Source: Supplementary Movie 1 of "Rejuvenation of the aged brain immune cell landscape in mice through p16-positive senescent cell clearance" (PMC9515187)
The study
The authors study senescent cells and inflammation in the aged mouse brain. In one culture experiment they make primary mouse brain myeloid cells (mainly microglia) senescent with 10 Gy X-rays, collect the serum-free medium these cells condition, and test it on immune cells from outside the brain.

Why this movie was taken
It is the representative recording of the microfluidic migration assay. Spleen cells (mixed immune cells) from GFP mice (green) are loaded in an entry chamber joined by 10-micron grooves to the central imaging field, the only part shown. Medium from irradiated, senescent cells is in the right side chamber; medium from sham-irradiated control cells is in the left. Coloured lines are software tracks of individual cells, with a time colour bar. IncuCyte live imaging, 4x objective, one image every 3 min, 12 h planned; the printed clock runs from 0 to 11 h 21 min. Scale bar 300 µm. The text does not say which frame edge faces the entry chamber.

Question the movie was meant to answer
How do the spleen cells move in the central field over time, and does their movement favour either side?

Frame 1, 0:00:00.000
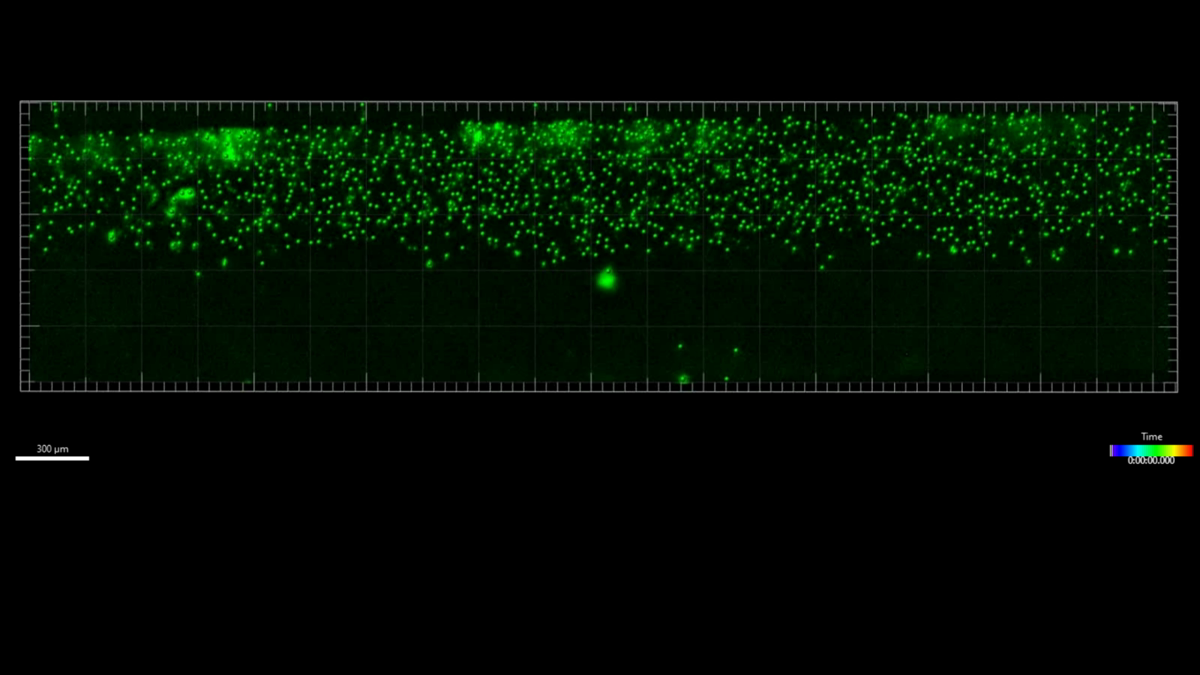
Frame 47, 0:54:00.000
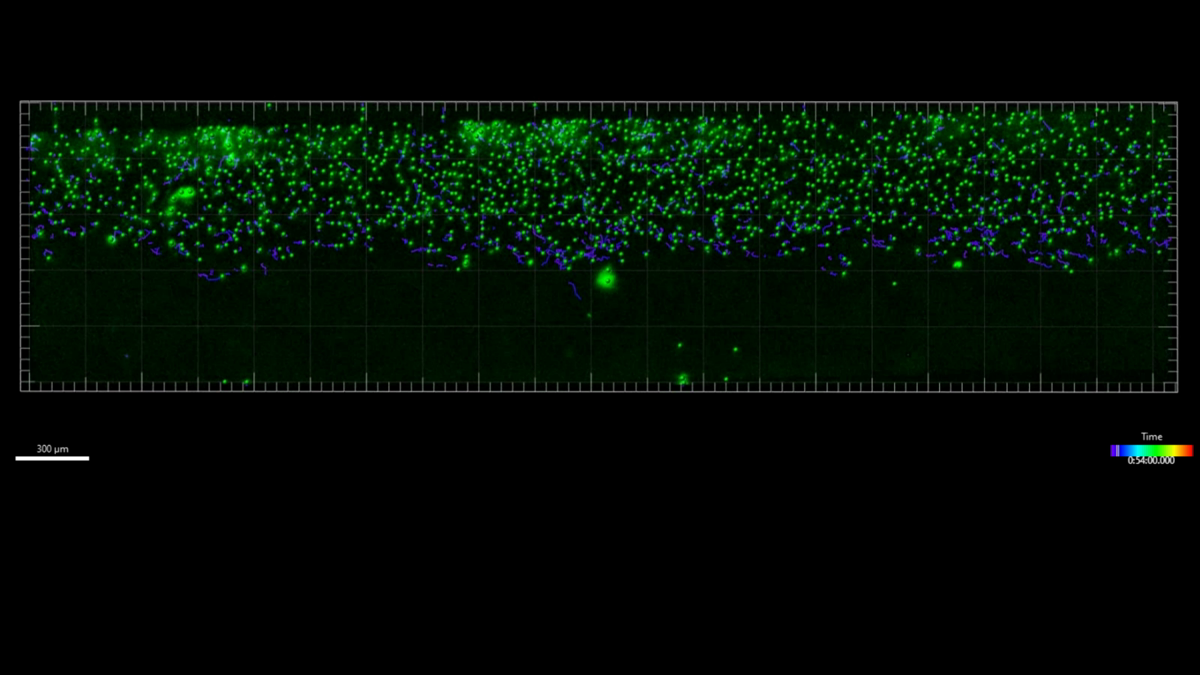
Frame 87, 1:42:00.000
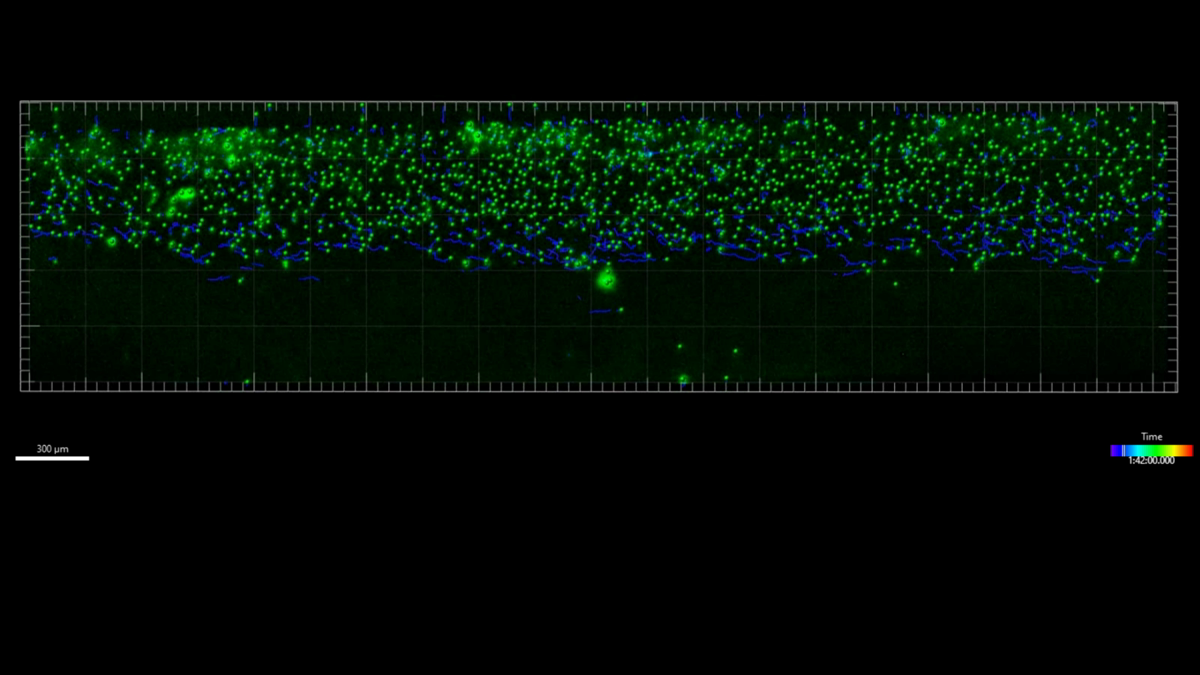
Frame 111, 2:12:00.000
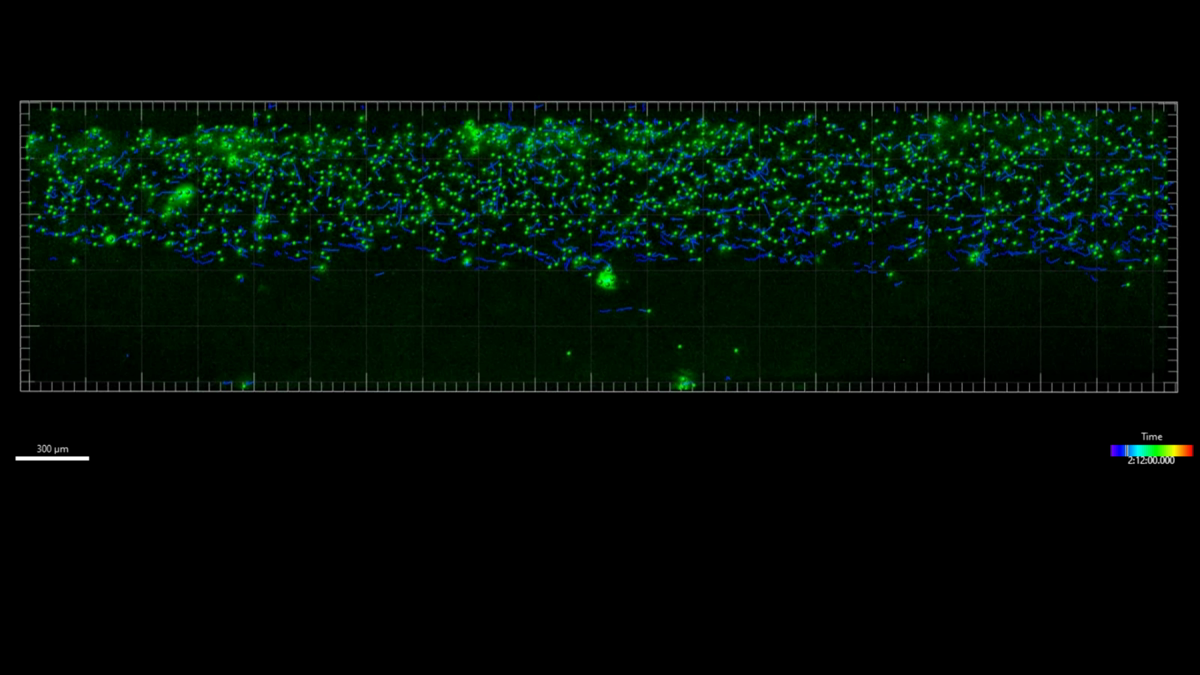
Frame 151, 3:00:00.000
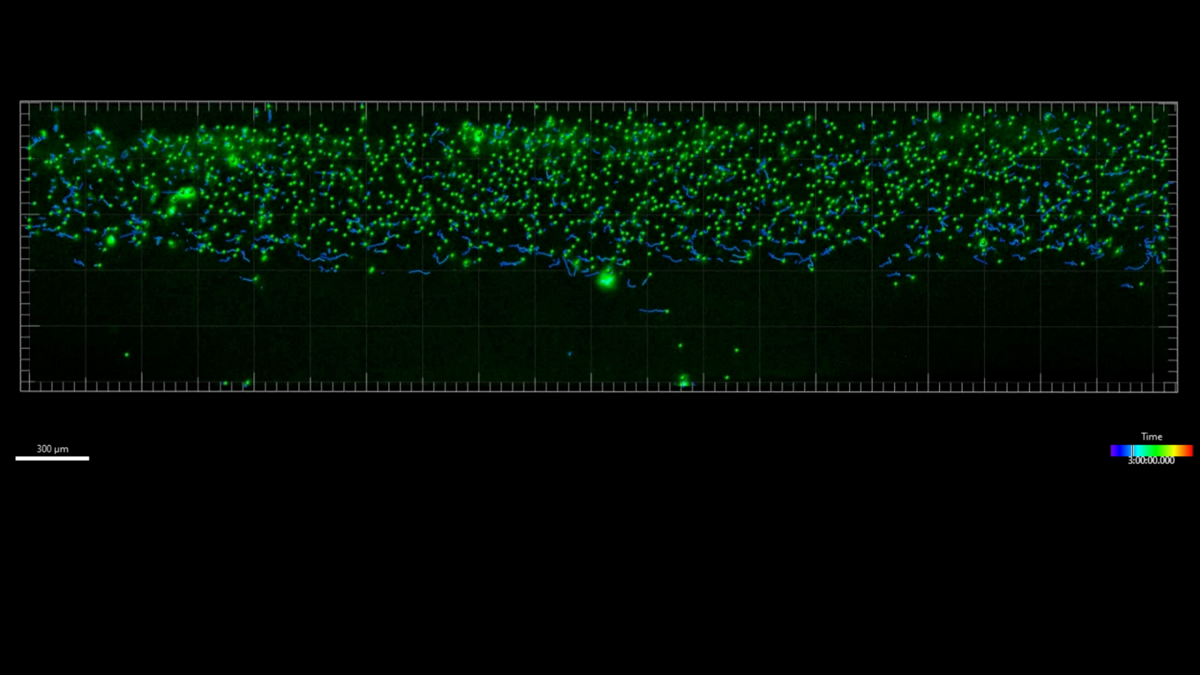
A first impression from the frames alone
The directional response starts all along the margin without spreading from the senescent side. Seen: within the first 1 to 2 h, margin cells in the control-medium third run toward the senescent side almost as often as those in the other thirds. Established knowledge: diffusion time grows with distance squared, so a chemokine-sized protein needs many hours to cross several millimetres. Inference: an early far-end bias needs a cue delivered by loading flow, a gradient set before imaging, a smaller or depleted factor, a repellent from the control side, a cell-to-cell relay, or a current.

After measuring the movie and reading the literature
Early rightward drift of edge cells suggests current
Spleen cells at the open edge start moving toward the senescent-cell medium within about ten minutes along the whole 4.7 mm field, and a sudden shared backward step at 24-27 minutes makes a slow fluid current a likelier main cause of the early movement than attraction to a chemical, although this one movie cannot prove it.

What is there. Spleen cells fill the upper part of the channel; the question concerns their lower, open edge. After removing local image jitter, edge cells move toward the senescent-medium side from the first minutes. In 0-24 min 77 of 127 edge cells move right by more than 2 px, 4 move left and 46 stay; by 81-111 min it is 84, 3 and 30 of 117. Cumulative displacement is above zero by 3-9 min in 6 of 6 bins across 4.7 mm. The test can see a delay: one of 15-60 min, imposed on the data, is reported as a later onset, though the interior control also crosses threshold in 4 of 6 bins, later. The control end responds more weakly (4.5 against 8.7 px at 81-111 min), not later. The first reader's observation is confirmed.

Why slow diffusion fails. With Fig. 3c dimensions and assumed diffusion constants, a chemokine-sized protein takes about 1.5 h to the near bin and a day to the far one. That part of the inference holds as an estimate.

What may move the cells. Beads, dye and matched media are missing, so a cause cannot be proved. The best clue is one step, 24-27 min, the most backward of 227: 63 of 135 edge cells step left, against 92 of 533 interior cells. Three of four large clumps and a floating-looking cell in open space go left too; the fourth clump goes slightly right. A tracking-free strip correlation shows the setback strongest at the left and absent at the far right. All four clumps travel net right by 22-73 px in 111 min while three attached objects stay. A shared backward step is easy to get from a pressure disturbance and hard from chemotaxis. The Methods describe volume exchanges and an extra 10 µl drive just before imaging.

What speaks against it. Outside that step, edge bins share no more fluctuation than the interior, and clump steps do not follow cell steps. The rightmost clump drifted left while cells beside it went right. A gradient already laid down by loading, or active crawling on top of flow, remains possible; I put flow as main early cause at 0.65.

Consequence. The first two hours of this one recording should not be read as chemotaxis without those controls. The paper's conclusion rests on six devices with sides randomised and is not tested here. I found no timing or position analysis in it. Uncontrolled residual drift of weakly adherent lymphocytes is a known caveat (PMC10562802); this is one more likely instance.

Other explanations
1. Chemotaxis to a gradient already present at the first image (loading carried medium in). About 0.18. For: immediate onset; faster near the senescent side at first; clump and cell steps not correlated outside the reversal; right-end cells go right while a clump goes left. Against: shared reversal; almost no leftward movers; clumps move too.

2. Chemotaxis to proteins diffusing in during imaging. About 0.04 for the first 2 h. Estimated L²/2D at D=150 µm²/s, reservoir about 0.9 mm outside the field (my reading of Fig. 3c): 1.5 h at the right bin, 25 h at the left; seen 3-9 min. L²/2D is a scale, not a threshold: sensitive cells could respond sooner, but still right before left. May add later.

3. Small fast factor (D=500): 0.5-7.6 h. About 0.03.

4. Repellent from the control side (predicts left first, not seen) or cell-to-cell relay (predicts a travelling front, none resolved at 3 min). Together about 0.04.

5. Crowd spreading into open space: explains the small downward motion, not rightward bias. About 0.03.

6. Stage drift or alignment: not the early bias, since debris and interior cells do not move with the margin; jitter and defocus at about 1:54-2:03 do corrupt tracking there. About 0.03.

7. Mixture with flow first and crawling later: compatible with everything, not separable here.

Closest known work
PMC10562802 (opened, passages): naive T cells in a flow-free device with 10 kDa dextran to verify gradient and lack of flow; it states that gradient devices are generally based on flow or do not control residual drifts, washing away weakly adherent cells. Same: lymphocytes, drift problem. Different: it avoids drift and does not concern this device. Left as new: only the measurement of drift-like motion in this movie, a new instance of a known caveat. PMC9515187 (source, opened): overall bias only. Seen as listings only, not opened: PMC7231302 and PMC6722731, PMC8033042. Searches covered titles and abstracts only.

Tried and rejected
One global jitter term in thirds gave a spurious left-right anticorrelation (-0.67); replaced by local jitter in six bins. Early inter-bin correlation 0.57 drops to 0.26 without the reversal step, no better than the interior: not used. The zero-lag peak rests on the same step. First draft said all four clumps step left at 24-27 min; template matching and images show one moves right, so corrected to 3 of 4. The third clump was already going left, so it is weak evidence for a sudden event. Template matching of every bright blob mixes single cells and crowded spots with false matches; only well-matched isolated objects are cited. Residual autocorrelation (<=0.11) is too noise-limited to tell crawling from drift. Automatic late blob tracks are confused by crowding and overlays; not used.

